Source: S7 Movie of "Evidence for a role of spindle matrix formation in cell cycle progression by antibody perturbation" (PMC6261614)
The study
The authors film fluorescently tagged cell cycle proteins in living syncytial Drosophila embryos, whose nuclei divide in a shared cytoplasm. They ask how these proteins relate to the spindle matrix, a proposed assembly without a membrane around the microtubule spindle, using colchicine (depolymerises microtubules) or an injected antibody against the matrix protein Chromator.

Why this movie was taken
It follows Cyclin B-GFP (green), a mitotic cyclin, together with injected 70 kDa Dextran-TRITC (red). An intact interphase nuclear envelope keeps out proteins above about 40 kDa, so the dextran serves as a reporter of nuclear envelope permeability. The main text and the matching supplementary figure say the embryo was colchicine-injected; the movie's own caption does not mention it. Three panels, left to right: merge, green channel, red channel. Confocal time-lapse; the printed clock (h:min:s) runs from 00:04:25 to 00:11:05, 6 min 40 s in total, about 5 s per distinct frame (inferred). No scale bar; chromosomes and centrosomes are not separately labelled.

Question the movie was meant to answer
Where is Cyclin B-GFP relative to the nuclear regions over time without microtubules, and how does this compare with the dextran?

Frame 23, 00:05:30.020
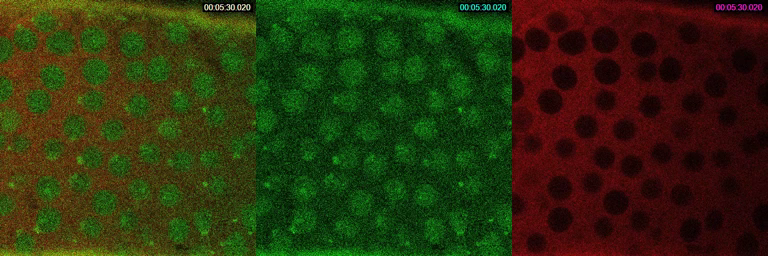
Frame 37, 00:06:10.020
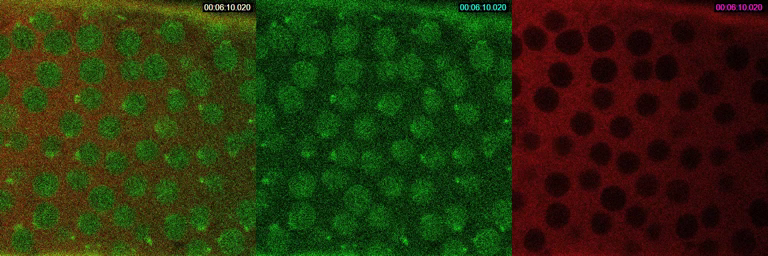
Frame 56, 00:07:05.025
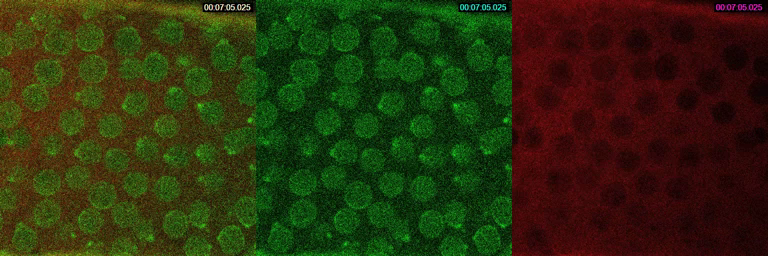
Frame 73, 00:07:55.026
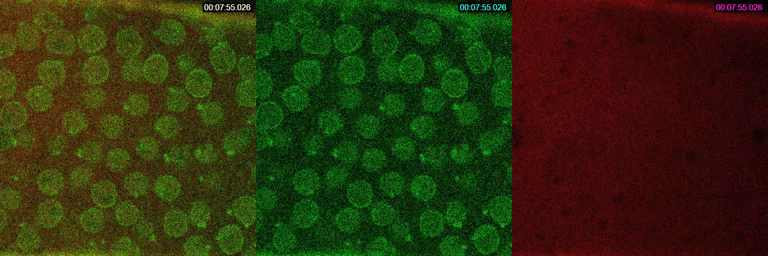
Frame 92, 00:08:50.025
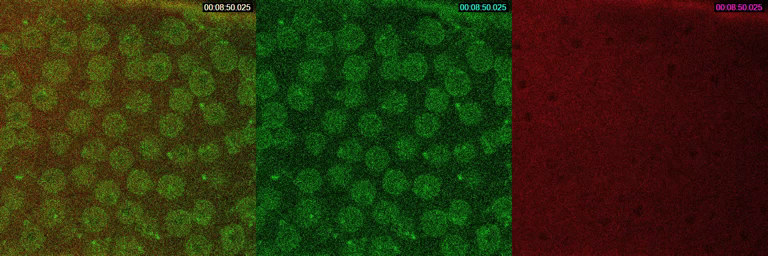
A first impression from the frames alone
The Cyclin B enrichment hardly changes when the envelope opens. Seen and recorded in the notes: the interior stays near 1.6 times the cytoplasm while sealed, while dextran seeps in, and for over a minute afterward. Inference: if import set the level before opening and binding set it afterward, a dip or jump would be expected at the switch. A constant ratio suggests that the same binding sites already set the level inside the sealed nucleus, or that import and loss happen to match. The notes use the value but do not ask why it passes through permeabilisation unchanged.

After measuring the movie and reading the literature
Nuclear cyclin B stays put as envelope opens
In one fly embryo said to be treated with colchicine, all 34 measured nuclei kept at least 80% of their extra cyclin B for over a minute after the envelope let a large inert sugar in, though the ratio to the cytoplasm was not constant; the paper itself already plots the unchanged nuclear level.

What cannot be tested here comes first: these movies contain no import block, no photobleaching recovery, no binding mutant and no inert protein of matched size. They show whether nuclear cyclin B is kept, not why, and the decisive movie is one embryo.

Cyclin B-GFP is concentrated in the nuclei before mitosis. If only the envelope held it there, it should leak out about as fast as an outside tracer leaks in. I tracked 34 nuclei and aligned each to its own dextran half-filling. At 60-100 s afterwards the excess over cytoplasm was 1.013±0.019 of its earlier value; 34 of 34 nuclei kept at least 80% and 30 of 34 at least 90%, the same spread as between two sealed windows. Leakage at the dextran rate would have removed nearly all of it.

Several measurements go against the finding as written. The ratio is not constant: it rises while sealed in 30 of 34 nuclei and falls later in 34 of 34, from 1.57 through a peak of 1.79 to 1.45. The peak is mainly a cytoplasmic minimum; the interior has no bump (15 of 34) and the excess rises only 5-7%. Retention also does not last: the mean excess is 0.86 by 140-170 s and 0.77 by 170-190 s, and cytoplasm rises after opening in 33 of 34. The ratio depends on an unknown background.

Other movies help only partly. Dextran bleeds little into green in S18. Cyclin B does not collapse in S5 or S6, where opening is unmarked, and in untreated S5 it rises strongly. Ran rises in S10 when tubulin enters, uncorrected for bleed. Greatwall leaves before dextran entry, so it proves the method sees loss, not that free protein leaks at opening.

Association with, or partitioning into, the nuclear space for about 100 s after opening is the best account (about 60%). That the same sites set the level earlier is unsupported beyond a matching level (about 25%). Inert protein can concentrate in the nuclear volume of worm oocytes, so enrichment does not prove specific binding.

The main result is in the source paper: S1 Fig, made from this movie, is titled as unchanged and plots it; the text draws the matrix conclusion, and S3 Fig diagrams it. Left as new are per-nucleus counts and the correction about the ratio, a modest addition.

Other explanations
1. Import and loss match, or import continues (about 20%). For: Cyclin B shuttles in Drosophila spermatocytes (PMC10670764). Against: import would have to outrun a leak that fills dextran with a sigmoid scale of about 12 s. Untested.
2. Non-specific partitioning by size or charge (about 20%, overlaps the best explanation). For: inert tetrameric GFP concentrates in the nuclear volume of C. elegans oocytes (PMC11222656); in S10 Ran excess rises 47 to 76 and tubulin overshoots to 1.48. Against: dextran is not enriched here.
3. Bleed-through, bleaching or focus hides a loss (about 10%). Against: bleed estimate; same result in the 22 best-focused nuclei. Signal levels were not corrected for bleaching; a bleed of 1-3 counts could hide a loss of up to roughly 10%.
4. Asynchrony hid a large transient (below 5%). Alignment finds a rise of only 5-7%.
5. The small peak is out-of-focus rim signal, also highest near opening (rim bump in 29 of 34), or nuclear size change. Not excluded.
Greatwall is a limited control: it clears BEFORE dextran entry, by the paper's account, so it shows the method detects loss but is not a test of leakage through the opened envelope.

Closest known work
Nearest: PMC6261614 (source, opened). Same movie, same main result, same matrix reading. Left as new: only the per-nucleus counts, a limit on loss, and the correction that the ratio drifts and peaks.
PMC4114980 (passages): free tubulin about 1.6-fold enriched in the nuclear space of colchicine-treated Drosophila embryos without a diffusion barrier (citing Yao 2012), and Chromator binds tubulin. Differs: tubulin enters at opening, Cyclin B is already inside.
PMC11222656 (passages): C. elegans oocytes; tubulin and inert tetrameric GFP concentrate at breakdown, a HALO tag equilibrates. Differs in species, stage and probe. It cites Yao 2012 for dextran concentrating in fly spindles, which 70 kDa dextran does not do here.
PMC10670764 (passages): Cyclin B shuttling in fly spermatocytes; no permeabilisation test.
PMC3594322 (abstract only): human cyclin B1 binds mitotic chromosomes.
Yao 2012 and Schweizer 2015 known only through citations.

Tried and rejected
Per-frame mask: same shape, some misplaced disks; replaced by a fixed mask. First S18 bleed test invalid because nuclei drifted out of fixed disks; redone with tracking. Own-time versus clock-time of the peak: early and late groups differ by 19 s in half-time but 5 s in peak, overlapping bootstrap ranges, so not separated. S6 dip and rise not used: brightness changes and chromatin in the disk. S10 rise not corrected for mCherry bleed (red rises 68 to 195), so the Ran rise is only a lead. S15 and S18 intensities may be display-adjusted. Late frames: nuclei shrink or leave focus, so the late decline is not read as release.

